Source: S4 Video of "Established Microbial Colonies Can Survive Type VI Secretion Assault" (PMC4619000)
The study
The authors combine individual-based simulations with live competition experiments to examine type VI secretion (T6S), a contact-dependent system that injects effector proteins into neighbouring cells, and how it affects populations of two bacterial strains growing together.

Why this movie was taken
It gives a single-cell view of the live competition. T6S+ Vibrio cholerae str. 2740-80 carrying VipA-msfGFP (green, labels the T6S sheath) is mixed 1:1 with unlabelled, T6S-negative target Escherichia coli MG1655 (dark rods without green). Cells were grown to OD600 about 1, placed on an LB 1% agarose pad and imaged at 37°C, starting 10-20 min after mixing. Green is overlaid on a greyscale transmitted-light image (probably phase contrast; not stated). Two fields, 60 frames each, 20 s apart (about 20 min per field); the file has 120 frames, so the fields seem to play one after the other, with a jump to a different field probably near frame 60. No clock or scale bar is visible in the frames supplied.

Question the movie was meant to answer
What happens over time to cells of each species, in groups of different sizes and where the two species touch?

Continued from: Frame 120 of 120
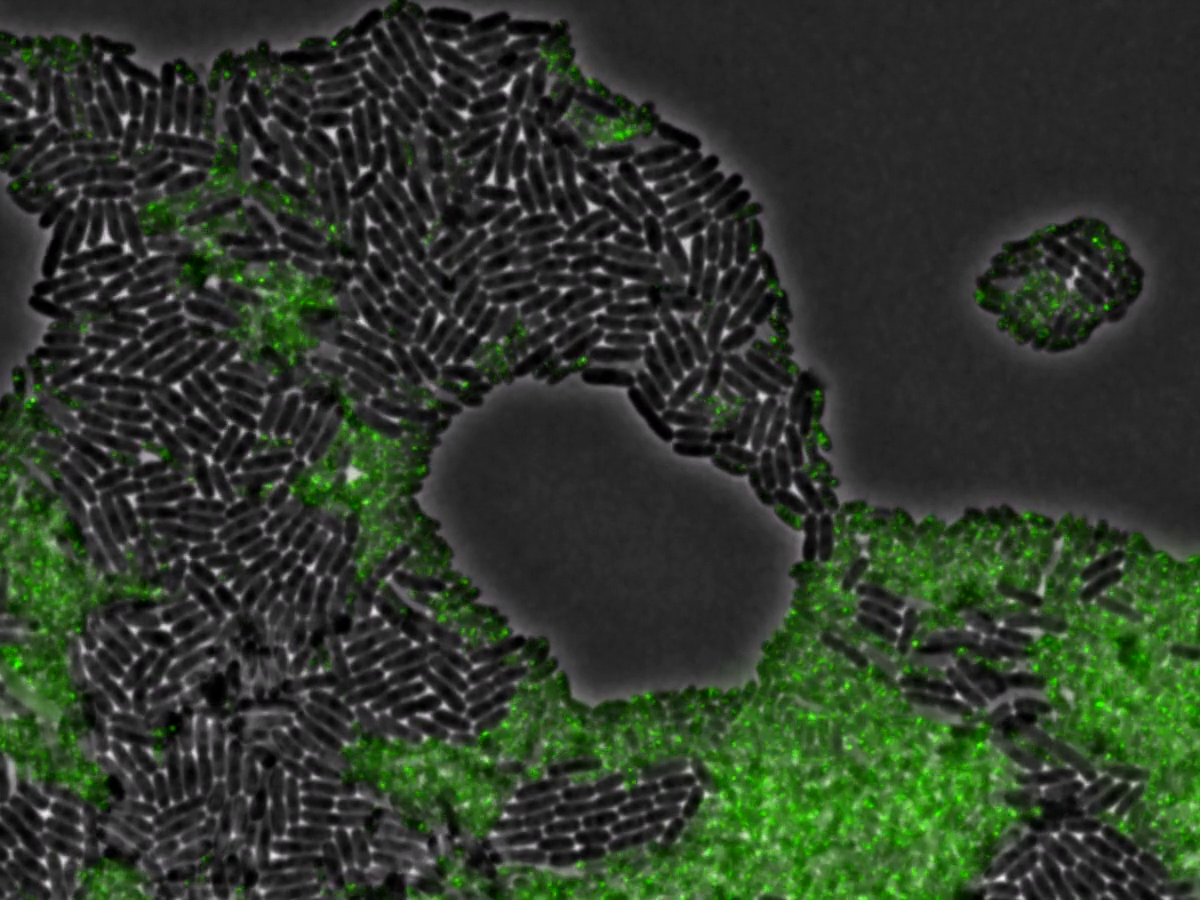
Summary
*V. cholerae* appears to kill by contact: a VipA/VipB sheath contracts and drives an effector-loaded tube into a neighbour. VipA-msfGFP foci redistributed throughout both fields, consistent with sheath turnover, although 20 s sampling misses individual firings.

In field 1 (frames 1-60), scattered border *E. coli* were condensing or paling within the first 3 min, while most singles stayed dense. By about 8 min singles and border cells were vanishing, turning pale or becoming compact dark bodies, probably because damaged envelopes leaked or burst. By about 12 min *V. cholerae* had closed the enclosed gap, and by 20 min a small cluster was eroding. Total *E. coli* cover rose by about 8% in the first 6 min, levelled off, then fell by about 5%, while the large rafts persisted.

Field 2 (frames 61-120) restarted with mostly intact cells. Isolated *E. coli* died in the lawn by about 5-10 min, the loose cluster became disordered, and from about 5 min dark bodies appeared in the lower part of the broad raft, some beside attacker pockets. That raft still expanded, the compact lower block stayed ordered to the end, and *E. coli* cover rose by about 13% over 20 min, so growth outpaced losses.

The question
The movie answers this partly. *E. coli* singles and contact-zone cells are lost most visibly (frames 9-26, 26-41, 61-76, 76-91). Small or loose clusters erode too (49-60, 66-91, 102-120), and large rafts mostly survive while borders and pocket edges suffer (26-60, 76-120). Exposure raises risk without fixing timing, since some surrounded singles persist. The two fields end differently: *E. coli* loses ground slowly where attackers dominate and gains where it forms one broad raft beside open agar. *V. cholerae* shows no obvious deaths and advances into some open space, but its crowded cells are hard to follow individually. Without a T6S-negative attacker, effector labels or death counts, T6S causation and the size of kin protection remain inferred.

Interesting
1. Some *E. coli* lose their density within 20-40 s (frames 18-20, 47-48, 73-74, 102-103), one fades over minutes (26-36), and others become compact dark bodies within 20 s (10-11, 70-71) that clear abruptly after about 100 s or last many minutes. Different effectors, doses or hit sites may be responsible. I am fairly sure the outcomes differ, but unsure why. Single-effector mutants with a membrane-integrity dye would test this.

2. Ghosts and dark remnants can persist for many minutes at contact lines, such as the ghost near the upper raft in field 1 (26-60) and the dark body above the loose cluster in field 2 (73-120). Remnants might separate attackers from living targets and slow further killing; such corpse barriers are reported in models and in *Acinetobacter* killing *E. coli* when lysis is slow (PMC7274471). The persistence is clear; a barrier effect here is untested. Labelling *E. coli* membranes and measuring neighbours' death rates with and without remnants would test it.

3. Dark bodies in the broad raft's lower interior (76-120), some a cell length or more from visible VipA-msfGFP, could be cells tipped upright by growth pressure, or dying cells that hidden attackers hit or growth carried inward. My confidence is low. Three-dimensional imaging with a viability dye, including an *E. coli*-only raft, would separate these.

